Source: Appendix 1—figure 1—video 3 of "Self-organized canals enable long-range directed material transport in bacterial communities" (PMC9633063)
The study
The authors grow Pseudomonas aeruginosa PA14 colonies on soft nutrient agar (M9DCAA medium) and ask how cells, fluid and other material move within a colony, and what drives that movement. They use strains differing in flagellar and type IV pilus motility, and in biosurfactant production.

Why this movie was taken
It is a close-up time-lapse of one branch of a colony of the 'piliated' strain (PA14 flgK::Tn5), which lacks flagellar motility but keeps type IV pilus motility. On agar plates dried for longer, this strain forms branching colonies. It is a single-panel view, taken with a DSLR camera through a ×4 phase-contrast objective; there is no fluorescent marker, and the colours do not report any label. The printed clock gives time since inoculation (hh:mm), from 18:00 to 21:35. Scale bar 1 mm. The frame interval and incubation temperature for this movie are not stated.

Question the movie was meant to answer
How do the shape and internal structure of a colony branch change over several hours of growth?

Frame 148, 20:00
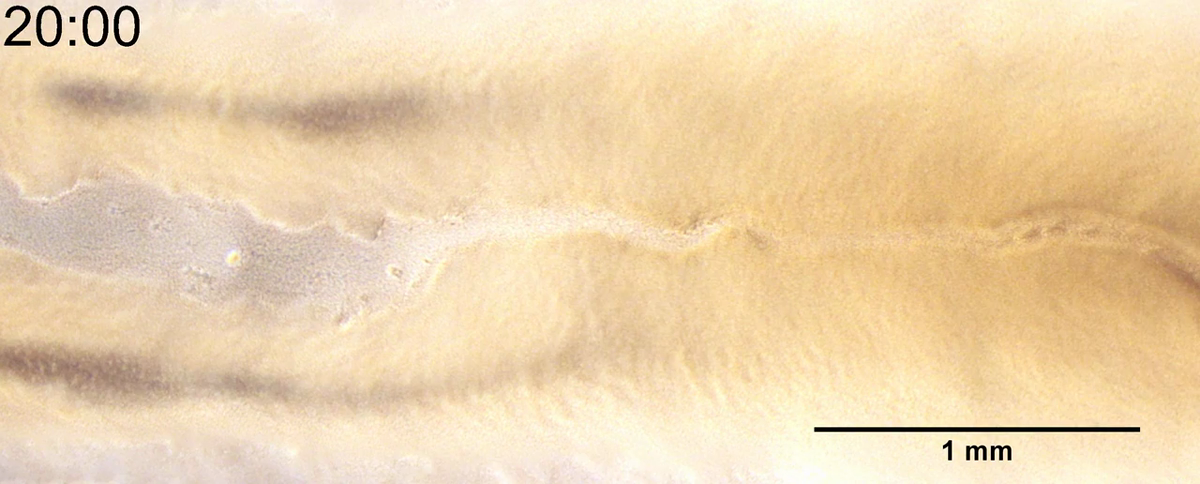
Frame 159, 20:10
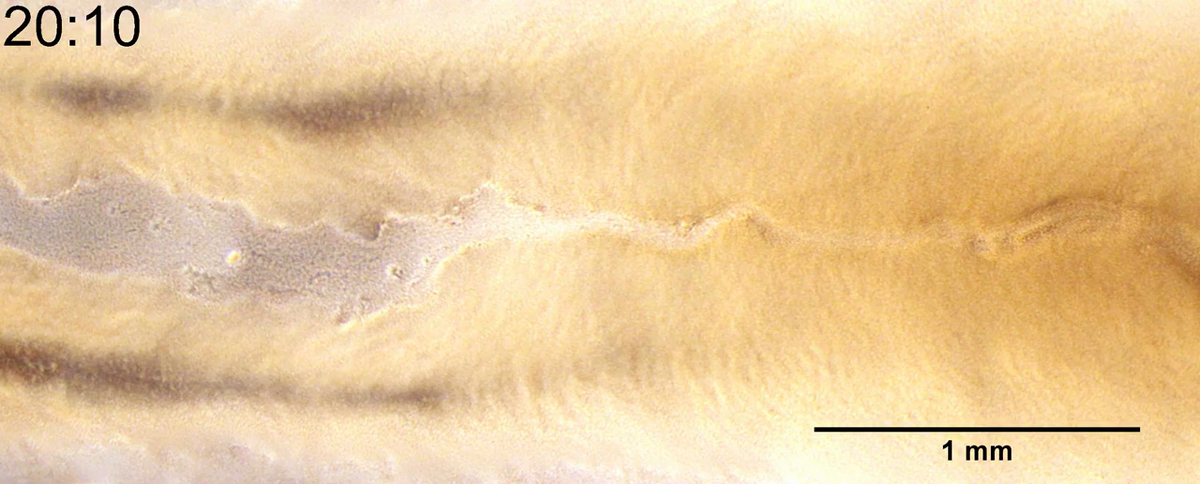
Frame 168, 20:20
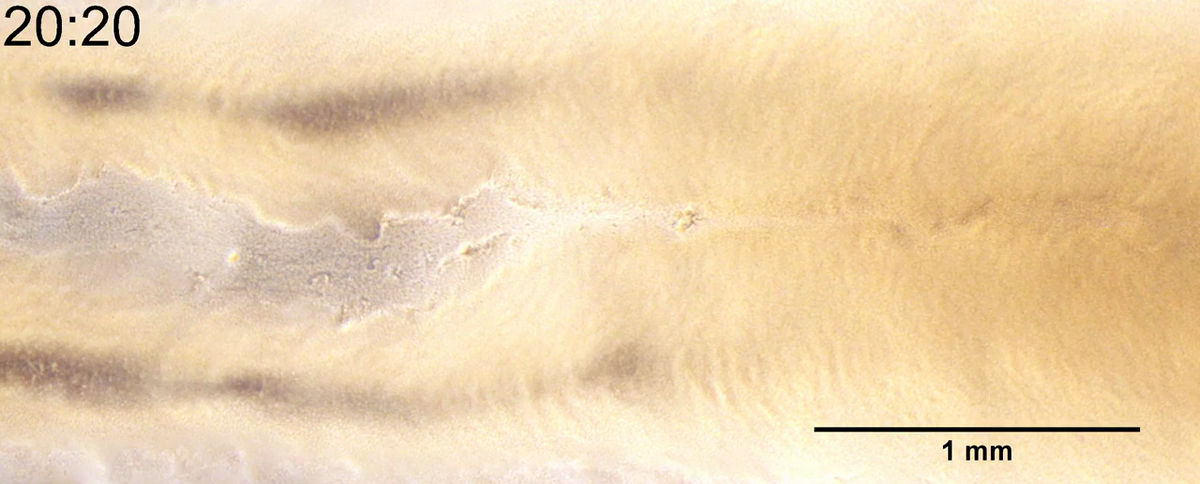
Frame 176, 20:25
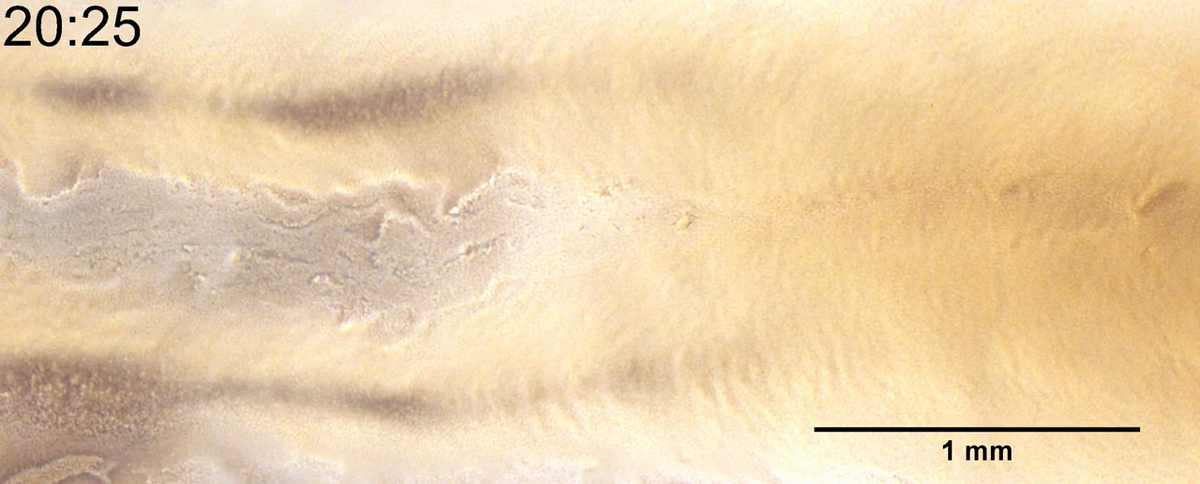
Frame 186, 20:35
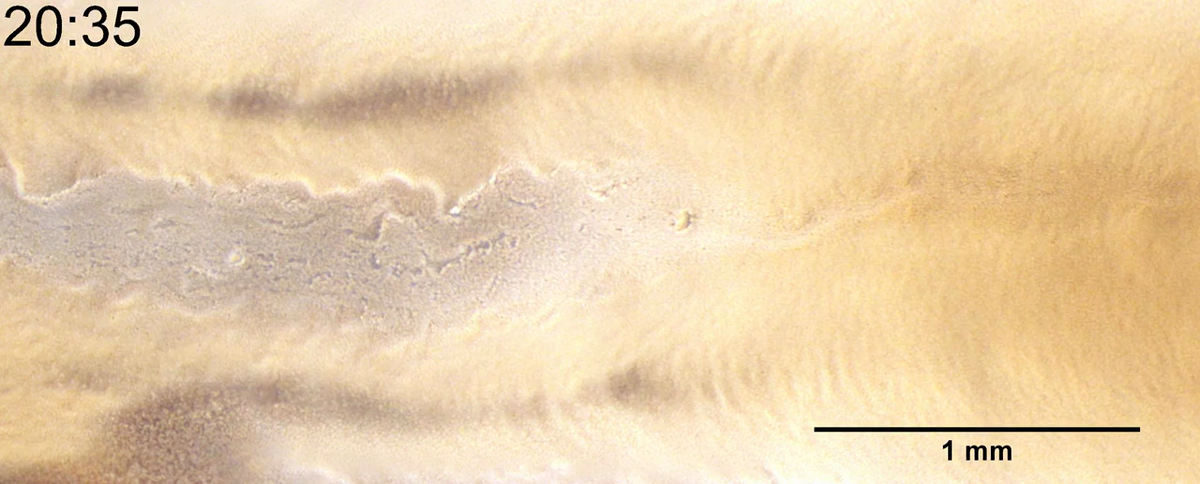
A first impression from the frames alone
A near-synchronous reorganisation around 20:15-20:25 affects centre and flank together. Seen: within about ten minutes a haze covers and then leaves one margin of the pale zone, the zone widens abruptly, the narrow path ahead loses its outline, and a dark granular area in the outer flank suddenly broadens to the edge of view. Before this, change was mostly local and gradual; afterwards the path re-forms on a new line. Inference: centre and flank may be hydraulically or mechanically connected, so that a pressure change, a breach of the outer flank or flow arriving from the rear acts on both at once. Shifts in illumination or contrast occur nearby in time but do not explain moved boundaries.

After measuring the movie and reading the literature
Colony edge and inner channel change together
Once, in one movie, a stretch of a bacterial colony's outer edge changed abruptly within five minutes while the fluid channel inside widened by roughly a fifth to a quarter over about 15 minutes, but the widening began just before the edge visibly changed and their link is untested.

First, what cannot be tested. The movie holds 44 pictures five minutes apart, each repeated six times. There are no tracers, the cause lies out of view, and the event happens once. Whether flank and canal are hydraulically connected is therefore undecided.

A branch of this flagellum-less P. aeruginosa colony carries one fluid canal along its middle. Behind the tip it opens into a pale zone nearly cleared of cells, between thick shoulders that slope to an outer edge.

What is seen, in 1 event of 1 movie: between 20:20 and 20:25 the lower-left shoulder darkens from 210 to 152 grey, and its outer edge gives way to granular, ridged material that remains. This is by far that region's largest change (z 22.5). From 20:15 to 20:30 the pale zone widens by 44-76 um, or 19-26% depending on the threshold, its largest 15-minute gain since 19:10 at all three thresholds. Its upper margin changes most in the same interval as the flank, its lower margin one picture later. Forward tissue is steady. Stage shift, exposure and compression do not explain the step.

Several measurements speak against a simple common step. Haze and the first widening come at 20:20, one picture before the visible flank step. At the strictest threshold the 20:25 width change ranks only 14th of 29. Part of the widening rebounds. A comparable gain near 19:25 had no flank step. The opposite flank changes only weakly (z 2.3). The narrow path does not vanish; it fades over an hour. An earlier estimate of a third wider came from a clipped window and is withdrawn.

The best reading, at about 40%, is that something met or broke through the branch's side just off-screen and the connected film readjusted. Coincidence is nearly as likely, about 35%. A surge from the rear, about 20%, fits the order better but not the lost edge. In Figure 5-video 2 a front touching an S. aureus colony jumps and gains dark granular material. This shows that contact can look similar; it is not a repeat. The paired event was found in 0 of 4 other movies.

The paper does not report it. The panel tied to the movie stops at 20 h, and the text describes gradual widening by flushing and predictable advance without merging. Hydraulic sliding in M. smegmatis is the nearest other work found. What remains new is the timing of one flank change with the fastest canal widening, not a mechanism.

A decisive test would image whole branches every few seconds, let two branches touch, and record canal width and tracer flow.

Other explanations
1. Coincidence, about 35%: ordinary canal widening plus an unrelated side lobe or contact. FOR: pale-zone advance is continuous from 20:00; widening of +37 to +49 um in 15 min at 19:25 without a flank step; paper says courses widen as flow carries cells away. AGAINST: 20:15-20:30 is the largest widening at all thresholds; upper-margin z 8.9.
2. Flow surge from the rear, canal first and flank second, about 20%. FOR: order; debris streaked along the canal at 20:25. AGAINST: does not by itself explain edge loss; no flow measured.
3. Focus, stage, exposure or codec, below 5% for the flank step. FOR: exposure change at 20:10, compression blocks; haze may be partly optical. AGAINST: registration, gain and forward body.

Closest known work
Nearest: PMC9633063 (source, opened). Same canals; reports widening by flushing and wandering courses. Left as new: one abrupt flank change timed with the fastest widening; a cause is not new, because it is untested.
PMC12568390 (opened by keyword): M. smegmatis 'hydraulic sliding': a fluid-filled channel expands and extends the protrusion, damaged tips leak and start new protrusions. Same: channel fluid and boundary linked. Differs: species, pellicle roof, clefts in agar, deliberate damage.
PMC10327653, PMC10540860, opened by keyword: tendrils and surfactant in swarms; no such event in passages returned. PMC4613199: B. subtilis film flow; no match for burst, merge, coalescence or channel. Others seen only as search openings.

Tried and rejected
Fixed yellowness threshold for area: disturbed by the 20:10 exposure and bright rims. Per-frame threshold: search limit at y=180 clipped the upper margin, so 'a third wider' is withdrawn; a check has no clipped columns at three thresholds. Phase correlation while the tip is in view: unreliable. Tile step search in Figure 1-video 2: high-z tiles not viewed one by one, not used. Ordering within 5 min: impossible. Tracking: no tracers.

